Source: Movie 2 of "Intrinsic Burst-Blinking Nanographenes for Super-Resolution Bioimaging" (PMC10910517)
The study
The authors synthesise nanographene dyes and test them as labels for single-molecule localization microscopy (SMLM), which needs emitters that switch between fluorescent and dark states so that neighbours can be located separately. One dye, DBOV-OTEG, is a red-emitting dibenzoovalene core carrying hydrophilic tetraethylene glycol chains.

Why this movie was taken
It belongs to a series testing the dye on amyloid fibrils in air and in aqueous solutions from pH 1 to 13. This one is the pH 1 solution. The sample is Aβ1–42 peptide fibrils with no cells; DBOV-OTEG is attached by physisorption. Single greyscale panel; bright signal is taken to be DBOV-OTEG fluorescence (the file does not name the channel). The printed clock runs from 0.00 to 5.00 s over 101 frames, about 50 ms per frame, matching the stated exposure time. Scale bar 2 µm.

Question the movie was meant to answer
How does the fluorescence of DBOV-OTEG on amyloid fibrils behave from frame to frame in a strongly acidic solution, and where in the field does signal appear?

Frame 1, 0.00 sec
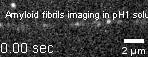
Aβ1-42 peptides stack here into amyloid fibrils, which other work shows to be cross-β filaments roughly 10 nm wide, far below the resolution of this image. DBOV-OTEG molecules sit on them by physisorption, probably through contact between the flat aromatic core and hydrophobic strips of the fibril surface, while the glycol chains keep the dye compatible with water. In SMLM, each dye must spend most of its time dark and emit in brief bursts, so that neighbours can be located one at a time. At pH 1 the acidic side chains and histidines of Aβ should be protonated, leaving the peptide net positive. The experiment asks whether the dye still switches, and stays bound, under those conditions.

In this first 50 ms exposure only a sparse subset of dyes is emitting. Several separate spots of unequal brightness, with faint haze between some of them, line up along a narrow band crossing the roughly 15 µm field, as expected for dye on a long fibril, a bundle or fibrils end to end. A bright spot well off this band may be dye on the glass or on a fibril fragment. Below the band there is little beyond noise. One frame cannot yet distinguish blinking from steady emission.

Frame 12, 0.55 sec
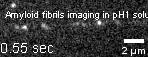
DBOV-OTEG is switching at pH 1: emission passes between sites along the fibril band within a few 50 ms exposures, so the signal is not steady. A bright site in the first frame is still emitting at 0.20 s but lost by 0.30 s. A neighbour about 1 µm away, faint at the start, is bright by 0.20 s and stays so to 0.55 s. Because both shine at 0.20 s, they are separate emitters rather than one dye sliding along the fibril. A site where the band leaves the field also goes dark by 0.20 s, and another about 2.4 µm inward from it is newly bright at 0.55 s.

The dye probably enters and leaves a long-lived dark state, such as a triplet or charge-separated state, but binding and unbinding would look similar. The persistent neighbour could be one long burst or several unresolved dyes. The off-band spot stays on in every exposure to 0.55 s; a dye cluster, another stable emitter or one dye with an unusually long on-time would all fit so far.

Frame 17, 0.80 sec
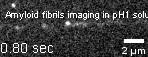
DBOV-OTEG keeps switching along the fibril at pH 1, and different dyes now carry the signal. The brightest band site at 0.55 s stays strong through 0.70 s and is lost by 0.75 s. That abrupt loss within about one exposure suits a single dye, or very few, entering a dark state, though bleaching or detachment would look the same until the site relights. The bright site nearer the other end dims at 0.60 s and is lost in noise at 0.65 s; the intermediate level may mean it switched off partway through an exposure.

After a quiet 0.75 s frame, a dye about 3 µm along the band from the first site appears at full brightness at 0.80 s. It is probably a separate bound dye turning on, but fresh binding from solution is possible. Such successive bursts sample new points on the same fibril path, as SMLM needs. Weak signal beside it persists throughout, perhaps several unresolved dim dyes, and the off-band emitter stays on.

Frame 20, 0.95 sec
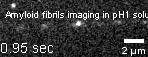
DBOV-OTEG on the fibril is now switching in short, successive bursts at pH 1. The dye that lit at 0.80 s stays bright at 0.85 s and is lost by 0.90 s, an on-time of roughly 100 ms. A dimmer site about 0.8 µm from it then emits at 0.90 s only, perhaps a dye that was on for just part of that exposure.

By 0.95 s strong emission comes from a third point, about 1 µm to the other side of the 0.80 s dye. It lies within the stretch that was already weakly fluorescent, supporting the idea that this stretch holds several dim or rapidly switching dyes. The back-and-forth order argues against steady sliding of one dye, though detachment and rebinding remain possible.

These bursts are far shorter than the earlier one lasting about half a second, so on-times vary, perhaps with each dye's local contact with the peptide. The off-band emitter remains on.

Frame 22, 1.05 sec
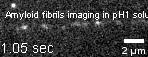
DBOV-OTEG goes on switching at pH 1, now with two well-separated stretches of the fibril lighting in the same exposure. The dye that was bright at 0.95 s is lost by 1.00 s, so its burst filled about one 50 ms exposure. The weak glow left at its site suggests dimmer dyes nearby, or one dye cycling faster than the camera can resolve.

At 1.00 s no dye on the band is strongly bright, but faint signal still traces parts of the fibril. At 1.05 s one emitter brightens about 2 µm from the extinguished one, and another over 5 µm to its other side. These two, about 7 µm apart, must be different emitters. The second lights within a few tens of nanometres of the dye that was bright at 0.55-0.60 s, after roughly 0.4 s dark. The first lies within 0.2 µm of the site that went out after 0.70 s, so may be a neighbour there. Return to the same point suggests a bound dye recovering from its dark state, though another dye binding at a favoured spot remains possible. The off-band emitter stays steadily on.

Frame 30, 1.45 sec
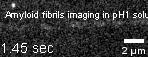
DBOV-OTEG on the fibril passes from bright bursts into a quieter spell at pH 1. The two dyes that were bright at 1.05 s fade by 1.10 s, one into the faint background and the other to a weak remnant. In the same exposure a dye about 1.7 µm beyond the first, near where the band leaves the field, flashes on, and a second brightens mid-band. The flash is lost by 1.15 s, when an equally bright spot appears about 0.35 µm away for that exposure only. Two neighbouring dyes or one dye hopping would both fit this handover.

From 1.20 s, only dim sites light. One, already faint at 1.15 s, persists to 1.25 s and is lost by 1.30 s; another flashes modestly at 1.35 s only. At 1.45 s no site stands out strongly, yet weak patchy emission still traces the fibril, probably from many dim or rapidly cycling dyes, though intrinsic fibril fluorescence could contribute.

The off-band emitter stays bright, so lost illumination or focus is unlikely. Most dyes are probably dark by chance at once; bleaching or detachment becomes likelier only if bright bursts fail to return.

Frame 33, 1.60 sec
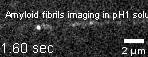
DBOV-OTEG bursts return to the fibril at pH 1, so the quiet spell did not mean the bright dyes had all bleached or left. Only dim sites flicker along the fibril at 1.50 and 1.55 s. At 1.60 s one dye then appears at full brightness, beside a weakly glowing stretch, where no strong signal stood out in the three preceding exposures. Probably a bound dye left its dark state, though fresh binding from solution would look the same.

The off-band emitter, on in every exposure until 1.45 s, is lost by 1.50 s and stays dark through 1.60 s. The fibril's weak emission continues, so illumination did not fail. Its nearly level brightness and abrupt loss, with no intermediate step, fit a single dye, or very few, with an unusually long on-time better than a cluster losing members one by one. Whether it switched off, bleached or detached is open; relighting at that spot would favour blinking.

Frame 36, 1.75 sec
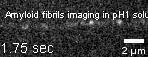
DBOV-OTEG emission shifts at pH 1 from one isolated burst to a crowded stretch of fibril, then thins out again. The bright dye of 1.60 s is lost by 1.65 s, so its burst lasted about one exposure. At 1.65 s several sites light together along nearly 3 µm of mid-fibril, and most fade by 1.70 s. This supports several dyes sharing that stretch; their overlap is probably chance, and the closest pairs would be harder to localize separately.

The dye at one end of this stretch behaves differently: moderate at 1.60 s, it brightens at 1.65 s and is still on at 1.75 s, for at least four exposures. Another site about 3 µm farther along brightens at 1.75 s, by dark-state recovery or fresh binding. Near the opposite end, a dim patch broader than the sharp bursts may be several weak dyes or an emitter out of focus. The off-band emitter has not relit.

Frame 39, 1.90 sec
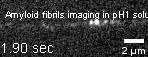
DBOV-OTEG now keeps several dyes emitting at once on one stretch of fibril at pH 1, with different on-times side by side. The dye on since 1.60 s is still bright at 1.90 s, a burst of at least 300 ms unless several unresolved dyes share its site. The dye 3 µm along stays bright at 1.80 s and dims at 1.85 s, when two sites between them light, about 0.65 µm apart. One of these is still on at 1.90 s while the other drops to a weak remnant.

At 1.90 s the strongest emission of this interval appears about 0.5 µm from the persistent dye, perhaps from one dye or from overlapping bursts. The bursts step toward that dye. A single dye hopping during each exposure would share out its light among the sites, but the stretch as a whole grows much brighter from 1.80 to 1.90 s, so several dyes are likelier. These distances far exceed the few nanometres of energy transfer, so the dyes probably switch independently, though fresh binding remains possible. The broad dim patch on the far side of the fibril has largely faded.

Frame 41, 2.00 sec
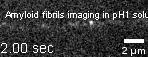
DBOV-OTEG on the crowded stretch of fibril goes dark site by site at pH 1, leaving one long-lived emitter. The strongest dye of 1.90 s is lost by 1.95 s, although its neighbour only about 0.5 µm away keeps shining. A full drop within one exposure fits a single bright dye somewhat better than overlapping bursts, which would have had to end together. The site about 1.4 µm from that neighbour, on since 1.85 s, brightens at 1.95 s and is lost by 2.00 s, a burst of roughly 150 ms.

The dye on since 1.60 s has now emitted through about 400 ms without obvious displacement, so it probably stays firmly adsorbed in the acid, unless several dyes share its site. Such different fates side by side point to local, molecule-level switching, though bleaching or detachment could end any one burst. A weakly glowing stretch about 4.5 µm away holds its level at 1.95 s and fades partly by 2.00 s, probably as dim dyes there switch off.

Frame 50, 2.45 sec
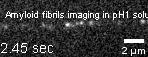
DBOV-OTEG switching at pH 1 now hands over from one long-lived dye to several sites on the fibril. The dye on since 1.60 s stays bright in every exposure to 2.40 s, about 0.8 s, then dims at 2.45 s. It may have switched off partway through the exposure or left weaker neighbours emitting.

A site about 2 µm away brightens at 2.40 s, but at 2.45 s the strong emission lies some 0.4 µm farther off. The long-lived site has not shifted likewise, so this is not sample drift. Probably a second dye took over, though a hop or rebinding of one dye is possible. Another site, about 1 µm from the dimming dye, strengthens at 2.45 s, and a new one lights over 5 µm away, near where the band leaves the field.

Off the fibril, an emitter about 1.5 µm away is visible at 2.10 s only. Free dye would blur within 50 ms, so it was probably briefly adsorbed to glass, or blinked there. If adsorbed from solution, fresh binding to the fibril becomes more plausible.

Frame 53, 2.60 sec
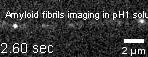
DBOV-OTEG emission leaves the middle of the imaged fibril and reappears toward both sides of the field, still switching at pH 1. The fibril itself continues to the field's edges, so these are not its ends. The bright dye of 2.45 s drops by 2.50 s, a burst of about one exposure. Weak emission remains through 2.60 s some 0.4 µm away, near the site that lit at 2.40 s, which favours two emitters over one dye hopping, though a hop back is possible. The long-lived site that had dimmed no longer stands out after 2.45 s, so its emission of about 0.8 s has ended, by a dark state, bleaching or detachment.

A different dye, about 5 µm from the lost mid-fibril dye, then jumps to full brightness at 2.55 s and stays fixed at 2.60 s. Only faint signal was there at 2.50 s, so a bound dye probably recovered, though fresh binding fits too. Toward the opposite side, over 12 µm away, the emitter that lit at 2.45 s persists throughout and brightens. With both shining together, the mid-fibril darkening cannot reflect lost illumination overall.

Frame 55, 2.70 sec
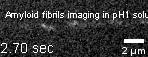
Both bright DBOV-OTEG emitters toward the two sides of the field end their bursts between 2.60 and 2.65 s, and weaker switching resumes between them at pH 1. The dye that lit at 2.55 s therefore shone for about 100 ms. Its faint remnant at 2.65 s is gone by 2.70 s, perhaps because it switched off early in that exposure. The two lost emitters lay over 12 µm apart, so their joint loss is probably chance. A general loss of illumination is unlikely, because a site about 2.8 µm from the first dye, already weakly emitting at 2.60 s, brightens in the same exposure.

That site dims somewhat at 2.70 s while another about 0.8 µm away becomes clearer. Their simultaneous emission favours two dyes over one hopping. The mid-fibril patch also brightens modestly, its peak slightly displaced, probably as different dim dyes take turns, though fresh binding remains possible.

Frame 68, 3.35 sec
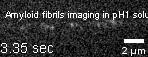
DBOV-OTEG bursts return to mid-fibril at pH 1, and two sites now relight where they had gone dark. Near where the band leaves the field, the emitter lost by 2.65 s is bright again from 2.75 to 2.85 s, within about 0.1 µm of its earlier position, and fades by 2.90 s. Mid-fibril, one dye lights at 2.80 s and stays on to 3.05 s, a burst of about 300 ms. A site about 2 µm from it flashes at 2.95 s, is dark at 3.00 s and relights at 3.05 s within about 0.1 µm, as a neighbour 0.5 µm away also emits. Such quick returns favour recovery of bound dye, though rebinding or a second dye at the same spot is possible.

About 1.2 µm from the first dye, a site that had glowed weakly throughout brightens at 3.10 s. The interval's strongest burst follows at 3.25 and 3.30 s, some 0.3 µm away, and only a moderate spot another 0.3 µm along remains at 3.35 s. One dye stepping along the fibril could produce this order, but the changing brightness and the weak sites already there make closely spaced dyes likelier.

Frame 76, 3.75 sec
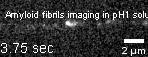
DBOV-OTEG switching at pH 1 passes through several brief bursts along the fibril, then concentrates in a bright mid-fibril cluster. One dye, moderate at 3.40 s, stays bright to 3.55 s and is lost by 3.60 s, a burst of about 200 ms. It lies within a few tens of nanometres of the site that emitted at 1.85-1.95 s, so the same bound dye may have recovered, or another occupied the same spot. Two others, about 0.9 µm and over 5 µm from it, flash at 3.50 s; by 3.55 s the nearer is gone and the farther is reduced to a weak patch, itself gone by 3.60 s. Their differing endings again favour independent switching.

A mid-fibril site already visible at 3.35 s emits moderately through 3.65 s. By 3.70 s a much stronger source has appeared about 0.35 µm away, with emission still present at the older site, and this lopsided patch persists at 3.75 s. Two or more neighbouring dyes therefore fit better than one hopping, whether the newcomer recovered from a dark state or freshly bound. At this spacing, near the diffraction limit, simultaneous bursts overlap and would be harder to localize separately.

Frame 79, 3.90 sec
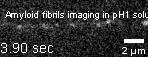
DBOV-OTEG in the mid-fibril cluster switches off in sequence at pH 1, and emission then spreads to several weaker sites along the fibril. The strong source of 3.75 s falls to a faint remnant by 3.80 s, while the older site about 0.3 µm away stays bright through 3.85 s and is only weak at 3.90 s. Since both were shining at 3.75 s and ended separately, this strengthens the case for two or more dyes sharing the spot. Their staggered endings would also let each be localized once its neighbour went dark.

A different dye, about 4.6 µm along, flashes at 3.85 s only. At 3.90 s a site 1 µm back from it brightens where weak emission already existed, so a second dye is likelier than a hop. A dye toward the opposite side of the field also appears. Where the band leaves the field, a site that was faint at 3.75 s strengthens step by step to 3.90 s. It lies about 0.4 µm from the emitter last seen there near 2.85 s, so it is probably a different dye. Recovery from dark states probably explains these gains, though fresh binding remains possible.

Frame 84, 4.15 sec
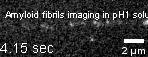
DBOV-OTEG gives one of its strong, sharply bounded bursts toward one side of the field at pH 1, while dimmer emission farther along the fibril outlasts it. A dye appears at full brightness at 3.95 s, about 0.4 µm from the moderate site of 3.90 s, holds its position at 4.00 s and is lost by 4.05 s, an on-time of roughly 100 ms. A faint glow left at the older site at 3.95 s favours two neighbouring dyes, though a hop remains possible. The burst also coincides, within a few tens of nanometres, with the one at 2.55-2.60 s. The same bound dye may have recovered after more than 1.3 s dark, unless another dye occupied the same favoured spot.

Mid-fibril, one site stays modestly lit throughout while a neighbour 1 µm away flashes at 3.95 s. The pair about 1 µm apart farther along weakens by 4.10 s; at 4.15 s a site beside it brightens, probably another dye leaving its dark state, or fresh binding.

Also at 4.15 s, an emitter appears about 1.5 µm off the fibril. Its compact spot suggests dye held on glass, newly adsorbed or blinking there, so not every burst belongs to amyloid.

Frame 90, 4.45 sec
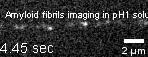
DBOV-OTEG passes through another lull in bright bursts over most of the fibril at pH 1, then recovers at several points. The off-fibril emitter of 4.15 s leaves only a faint trace at 4.20 s and is gone by 4.25 s, which fits brief dye contact with glass or blinking there. On the fibril, bright bursts give way to weak emission that by 4.30 s traces much of its length. Only the site where the band leaves the field stays clearly lit, so the lull is not a general loss of illumination. Because the weak glow shifts between exposures, many dim or rapidly cycling dyes probably contribute, perhaps over some intrinsic fluorescence.

Toward the opposite side of the field, a dye emerges at 4.35 s and holds its place to 4.45 s, when a second about 0.5 µm away has strengthened beside it; their joint emission indicates two emitters. A mid-fibril site brightens at 4.40 s and is strong at 4.45 s, as another about 3.5 µm away becomes bright. Both had weak signal beforehand, so recovery of bound dye is likely, though fresh binding remains possible.

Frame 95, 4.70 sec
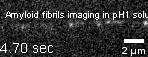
DBOV-OTEG moves at pH 1 from one dominant burst to several moderate emitters along the fibril. The mid-fibril dye that was strong at 4.45 s drops to a weak remnant by 4.50 s. The dye 3.5 µm away brightens further, holds its place through 4.60 s and leaves only faint haze at 4.65 s. Its burst of about 200 ms, ending within one exposure, suits a single adsorbed dye entering a dark state, though bleaching or detachment would look the same.

At 4.70 s a compact emitter stands out about 2 µm from that lost dye, within a stretch that glowed weakly at 4.65 s. The known pair 1 µm apart sharpens too, beside a faint line of emission along the fibril, probably many dim dyes. Recovery of bound dye is likely, though fresh binding remains possible.

Toward one side of the field, the close pair is lit together through 4.60 s, but only one member stands out afterward, strengthening the two-emitter reading. Where the band leaves the field on the other side, the site lit since about 3.75 s persists while fluctuating, so it may be several dyes.

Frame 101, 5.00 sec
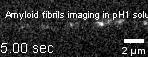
DBOV-OTEG is still switching on the fibril at pH 1 as the recording ends, with total fibril signal no lower than at the start. Beside the persistent emitter where the band leaves the field, a flare at 4.85 s is centred about 0.3 µm inward, close to the site last bright at 2.85 s. It fades by 4.90 s, leaving the persistent emitter alone at 4.95 s. This relit neighbour beside a continuing site strengthens the case for at least two dyes there.

At 4.90 s an intense, compact emitter flashes about 2 µm off the fibril for one exposure only, probably dye briefly held on glass. Its spot is as wide as those of other single emitters, so a detector event is unlikely. At 4.95 s several fibril sites light together; one mid-fibril site is lost by 5.00 s, while another near the known pair becomes dominant.

Continued bursts on the same path suggest that acid leaves enough dye bound and switchable for localization. Dark-state recovery is likely, but replenishment from solution could also sustain them; this movie cannot separate the two.

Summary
Aβ1-42 peptides form the amyloid fibril, and DBOV-OTEG adsorbed on it reports its path through bursts of fluorescence. At pH 1, different dyes light in turn from 0.00 to 5.00 s while most presumably stay dark. Many bursts last 50-200 ms, such as 0.80-0.85 s and 3.95-4.00 s. One site emits for about 0.8 s, from 1.60 s until it dims at 2.45 s. Bright bursts pause around 1.20-1.55 s, return at 1.60 s, and weaken over most of the fibril around 4.20-4.30 s before recovering. Neighbouring sites often shine together but end separately, as in the mid-fibril cluster at 3.70-3.90 s, so several dyes probably switch independently. Some sites relight at nearly the same point after a dark interval. Weak, patchy emission traces the fibril even in the lulls. A bright emitter off the fibril is lost by 1.50 s and does not relight. Dark-state recovery probably drives the bursts, but binding from solution could contribute.

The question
The movie answers this partly. It clearly shows intermittent emission in strong acid: bursts appear and vanish within one or a few exposures (0.75-0.90, 1.60-1.65, 2.50-2.65 s) and continue to 5.00 s without lasting loss of fibril signal. In other work, the parent DBOV dye showed no significant change in single-molecule fluorescence with pH, and a related nanographene blinked without additives with a blinking time of about 100 ms (PMC8283754), which agrees with these bursts. Nearly all signal lies along one narrow band that runs out of the field on both sides, at shifting points, as the frames at 0.00, 2.45, 3.75 and 5.00 s show. Exceptions are the off-fibril emitter of 0.00-1.45 s and brief ones at 2.10, 4.15 and 4.90 s. The movie does not separate photoblinking from binding, bleaching or detachment. One field, partly covered by the caption and without another pH for comparison, cannot show whether acid changes the switching.

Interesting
First, weak emission and bursts recur in the same stretches of fibril, including mid-fibril and one side of the field. These may be bundles or surfaces that bind dye well. I am confident of the recurrence, less of the cause. Correlating localizations with atomic force microscopy of the same fibril would test it.

Second, on-times range from one exposure to about 0.8 s. Local contact with the peptide may alter each dye's dark-state kinetics, but unresolved neighbours could mimic long bursts. Confidence is low; sparser labelling, faster exposures and varied laser power would help.

Third, some sites relight within 0.1 µm or less of where they went dark (2.55-2.60 and 3.95-4.00 s; 1.85-1.95 and 3.40-3.55 s; 2.95 and 3.05 s), more often than randomly placed bursts would, while brief emitters also appear off the fibril. Bound dye may recover, or new dye may bind at favoured spots, and some may exchange with solution or glass. Confidence in the recurrence is moderate to high, in the cause low to moderate; washing out free dye, or bleaching the fibril and watching recovery in the dark, would separate these.

